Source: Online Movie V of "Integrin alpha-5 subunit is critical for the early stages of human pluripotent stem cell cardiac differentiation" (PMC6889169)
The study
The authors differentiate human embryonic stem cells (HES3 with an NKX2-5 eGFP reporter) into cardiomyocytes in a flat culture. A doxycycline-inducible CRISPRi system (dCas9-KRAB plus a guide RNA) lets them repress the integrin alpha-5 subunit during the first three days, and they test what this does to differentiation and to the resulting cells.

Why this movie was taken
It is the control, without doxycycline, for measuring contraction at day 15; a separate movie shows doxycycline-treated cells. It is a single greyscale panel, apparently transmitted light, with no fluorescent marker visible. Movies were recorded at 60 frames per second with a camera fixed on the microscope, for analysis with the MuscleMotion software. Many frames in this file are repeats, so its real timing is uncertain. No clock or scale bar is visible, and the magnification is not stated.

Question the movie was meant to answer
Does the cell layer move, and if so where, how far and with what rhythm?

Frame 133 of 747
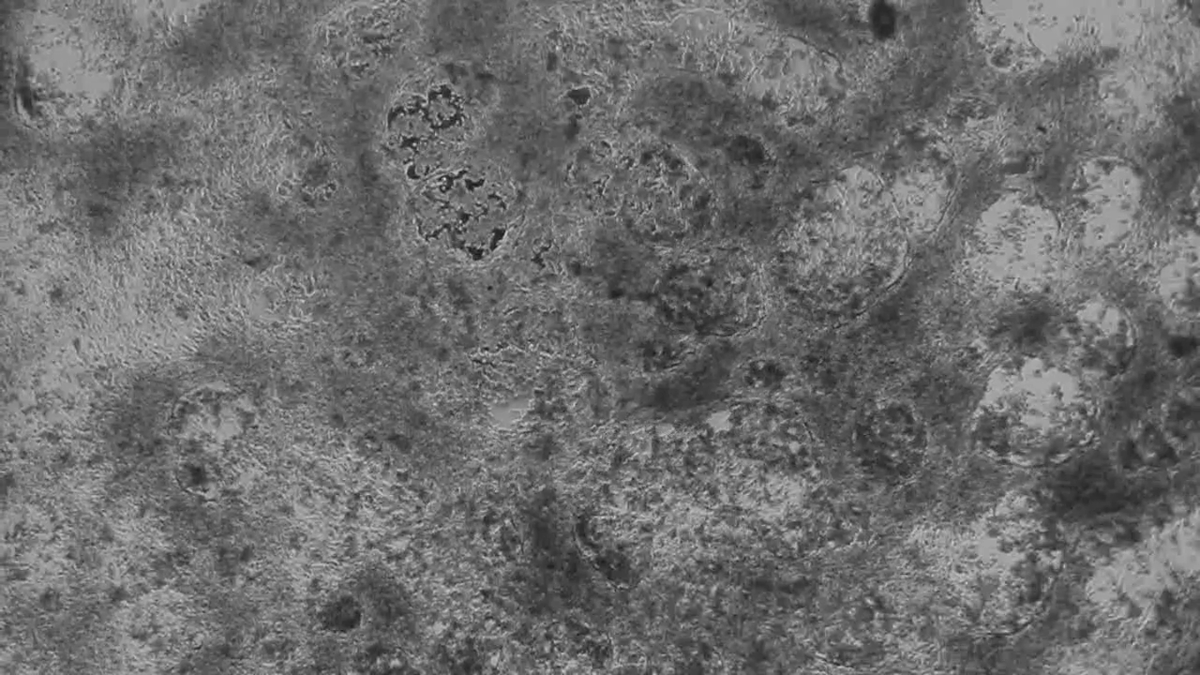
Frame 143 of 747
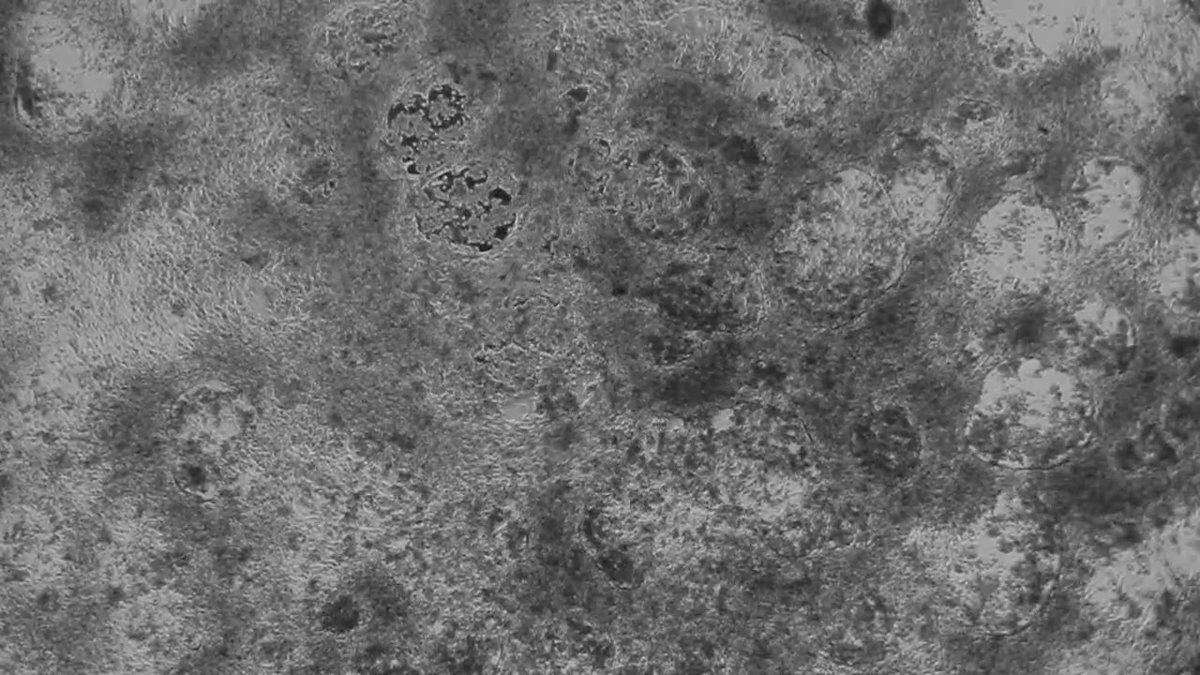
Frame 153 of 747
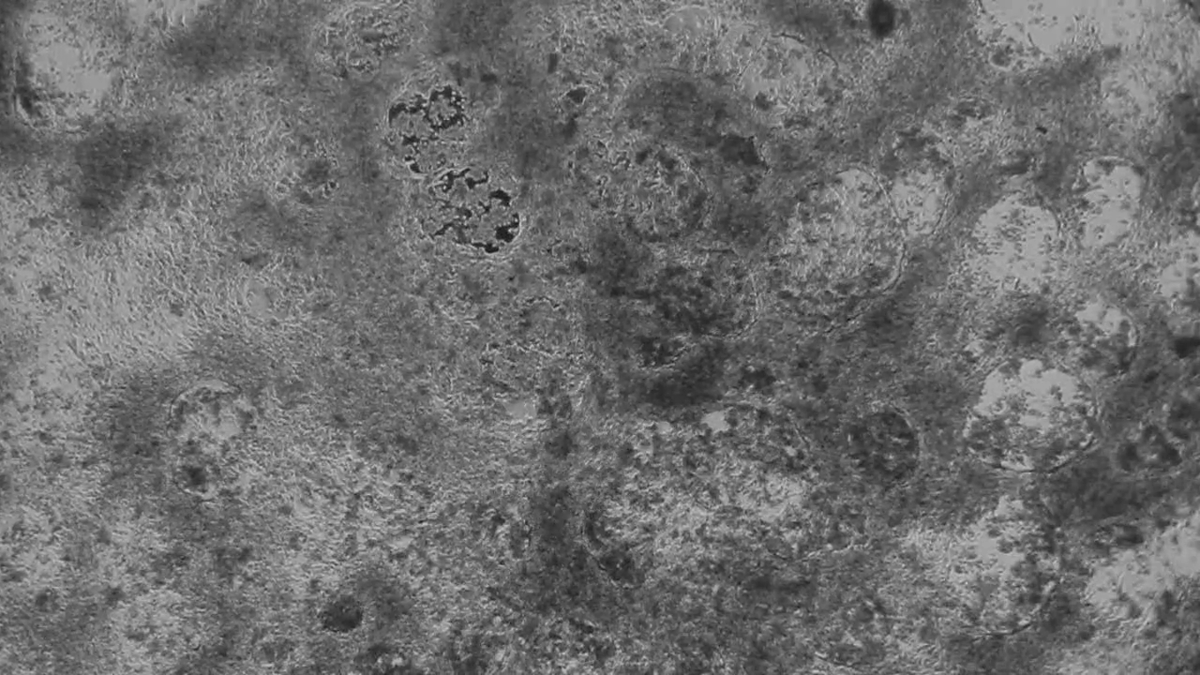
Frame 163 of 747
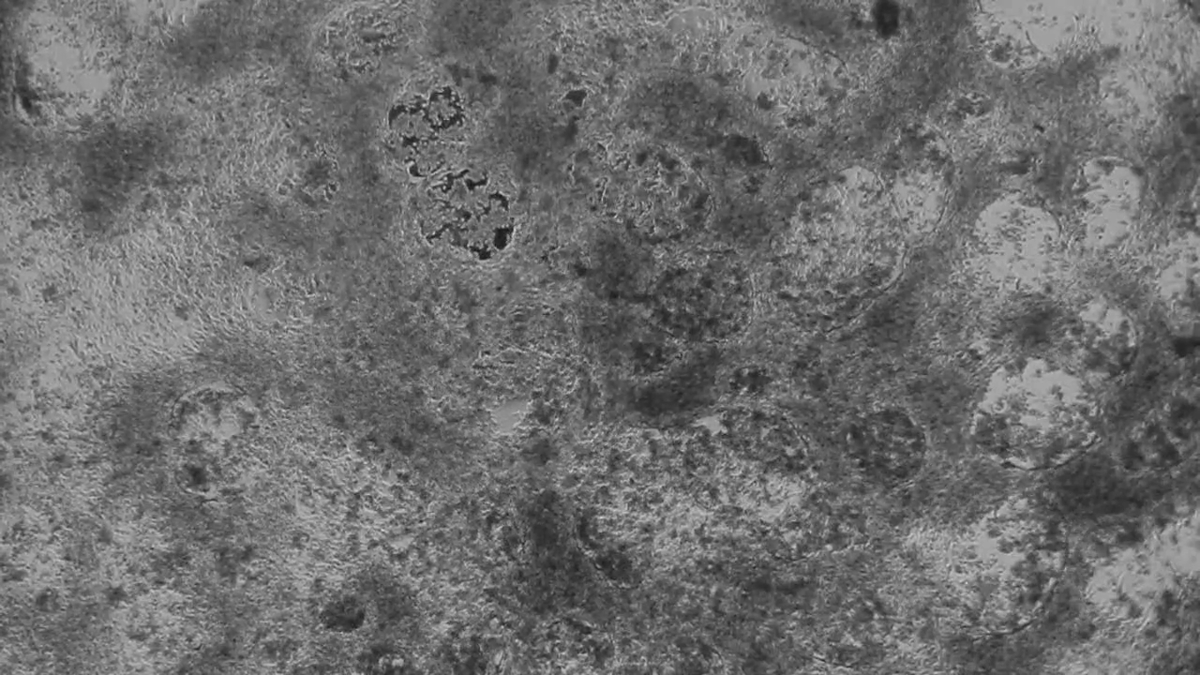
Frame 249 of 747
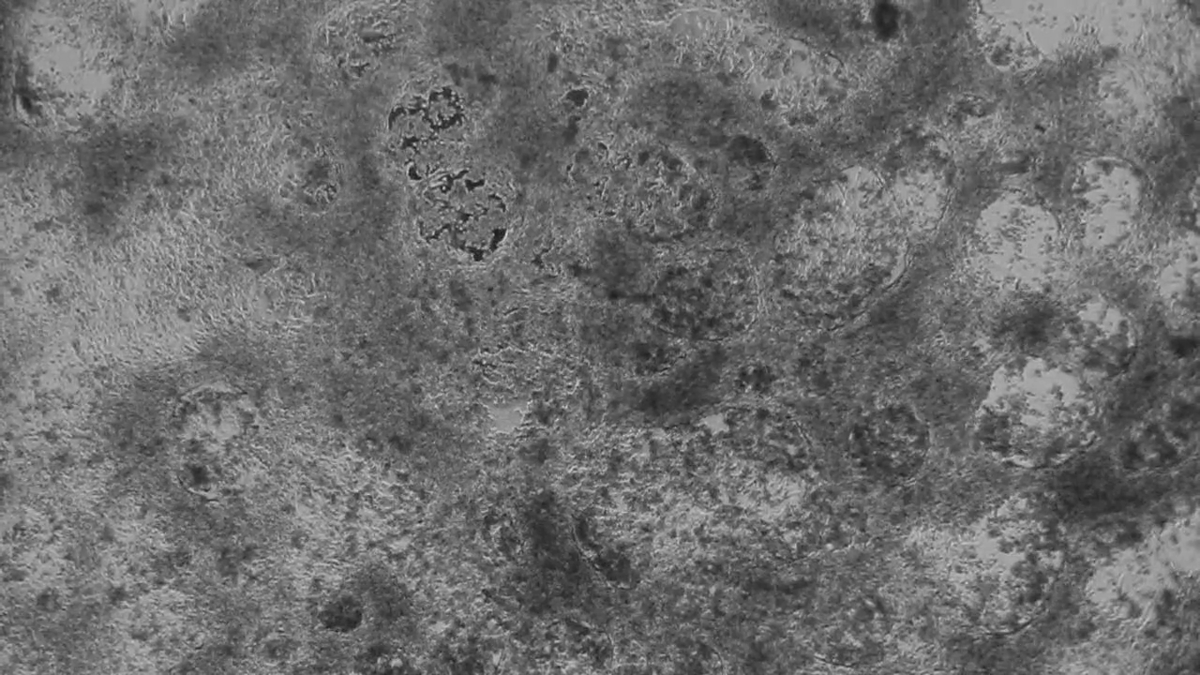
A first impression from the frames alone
Gap-side cells follow a loop rather than retracing their path. In the kymograph the dark cells enter the sampled line abruptly, slide along it while contracted, and leave at a different level. The dark blocks are therefore slanted and asymmetric in all 15 beats, whereas the tissue at the gap edge makes more symmetrical arches. Inward and return paths would thus differ. A single puller with elastic recoil would tend to retrace its path, while two pullers acting in sequence from different directions, or a viscoelastic restraint, would open a loop. Because the notes already show a dome-side pull first and a late hold near the lower speckled structure, the loop's area and direction of rotation could be a label-free measure of contraction asynchrony, which displacement amplitude alone would miss. The loop is read from one line, so it needs two-dimensional tracking.

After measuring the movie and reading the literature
Beating heart cells loop as contraction sweeps past
In this one sheet of lab-grown human heart cells, a cell beside a gap goes round a narrow loop on all 15 beats instead of out and back along one line, probably because contraction sweeps across the view rather than happening everywhere at once.

What came out against the claim first. The prediction that a contraction wave sets which way each piece of tissue circulates held for 78% of loop area but only 58% of 1087 sites, and the site count is no better than random smooth onset maps can give. Reversal by pacing, and any electrical cause, cannot be tested with these movies. The doxycycline sheet, the only candidate contrast, loops as well.

What is seen. A piece of heart muscle pulled by one neighbour should return along the way it came. The lower of two dark cells beside the gap does not: it travels about 31 px on outward and return paths 6-8 px apart, clockwise in 15 of 15 beats and in 10 of 10 tracking settings, with beats repeating to about 0.2 px. The upper dark cell and the gap edge could not be tracked. The fleck and cluster used as comparisons loop too, so the cell is not special: 249 of 256 sites moving over 3 px enclose more area than a retracing path would, although most loops are narrow (median ratio 0.13). Handedness forms patches, which rules out stage shake.

The sheet does not shorten in unison. Onset starts on the right, reaches the centre about half a beat later and the left about a full beat later. A travelling wave of about 673 px fits both halves of the recording (R 0.84-0.85, against 0.17-0.18 for synchrony), and the two onset maps nearly coincide.

What is inferred. That this asynchrony opens the loops. It is supported by wider loops where local onsets differ more (Spearman 0.36-0.48) and by handedness in the largest loops. 'Two pullers' is not shown: two drivers explain little of the cell's sideways motion (R2 0.27). Viscous lag cannot create the phase order but may widen loops.

Repeats. The control 4X movie shows loops of one handedness in all 6 beats at 116 of 210 sites after shake removal; control 10X is too noisy to count. These are single fields, so the claim covers them only.

In print. The paper keeps only a scalar trace and amplitudes (Fig. 5D; text), and its supplement has nothing on motion. PMC5583397 already showed delayed centres and contractile waves within one field. What is left as new is the looping path itself and its link to local asynchrony, plus a wave that, if magnification is as guessed, is far slower than the 19-23 cm/s in a check. Calcium or voltage imaging with paced reversal would decide the cause.

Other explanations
1) Kymograph slant from irregular cell shape alone: excluded for the lower dark cell by the 2D loop; about 3%. The cell does move mostly across the vertical line, which explains its abrupt entry.
2) Tracking or reference artefact: excluded for the lower dark cell (10/10 settings), not for the upper; about 3%.
3) Viscoelastic lag, or locally uneven adhesion, in a synchronously driven sheet: cannot explain onsets spanning a whole cycle in order, since a passive first-order lag is at most a quarter cycle (established mechanics). But it may widen loops, and the imperfect elastic model and equal fit of strain plus its derivative (R2 0.27) leave room for it. Main cause of the loops about 12%; contributor likely.
4) Stage drift or shake: would give one handedness everywhere; signs are mixed and patchy. Excluded in the main movie.
5) Out-of-plane tilt or focus change of domes: untested, could add to loop width; main cause about 7%.
6) Timing: loop shape needs only frame order. 625 frames at 60 fps make 10.4 s, matching the axis of the paper's control trace, so about 1.48 Hz is probably right. Reversed playback would flip handedness.

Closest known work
Nearest: PMC5583397 (opened, passages), optical flow of iPSC-cardiomyocyte cultures. Same: brightfield displacement and its convergence separate active from passive regions, show same-frequency centres with progressively delayed phases, and resolve contractile waves inside one microscope field before cultures synchronise. Left as new: closed 2D paths with patchy handedness, tied to local asynchrony; no loops appeared in the passages read.
PMC7511828 (opened, passages): order and direction of motion vary in space and with pacing site; conduction 0.19-0.23 m/s and near-synchronous movement.
PMC9299844 (opened, passages): multiphasic contraction on rigid plastic, attributed to adhesion and cell heterogeneity with alike action potentials; a reminder that mechanical complexity need not be electrical.
PMC6004038 (abstract only): microscopic re-entry with slow conduction in HL1-6 cells.
PMC5509676 (abstract only): inducible rotors in hESC-derived atrial sheets.

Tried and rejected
First tracking (16 px search) clipped the large central motion; redone at 30 px. Upper dark cell and gap edge depend on the reference: not used. Two-driver and driver-plus-derivative regressions both gave R2 0.27 for the dark cell's sideways motion, so they do not separate 'two pullers' from 'one puller plus lag'. Handedness prediction failed by site count and passed by loop area, so it is reported as mixed. Rotor search: weak singularities only. A plotting error and a memory error cost partial outputs, remade in checks. Dox as a negative control failed: it loops too, with a wider ratio (0.20-0.22 against 0.13) but near noise (0.39 px median motion, residual sd 0.06), and its onsets also fit a wave (R 0.78-0.79 against 0.32-0.40). Loop shape shows no treatment effect that single fields could support.

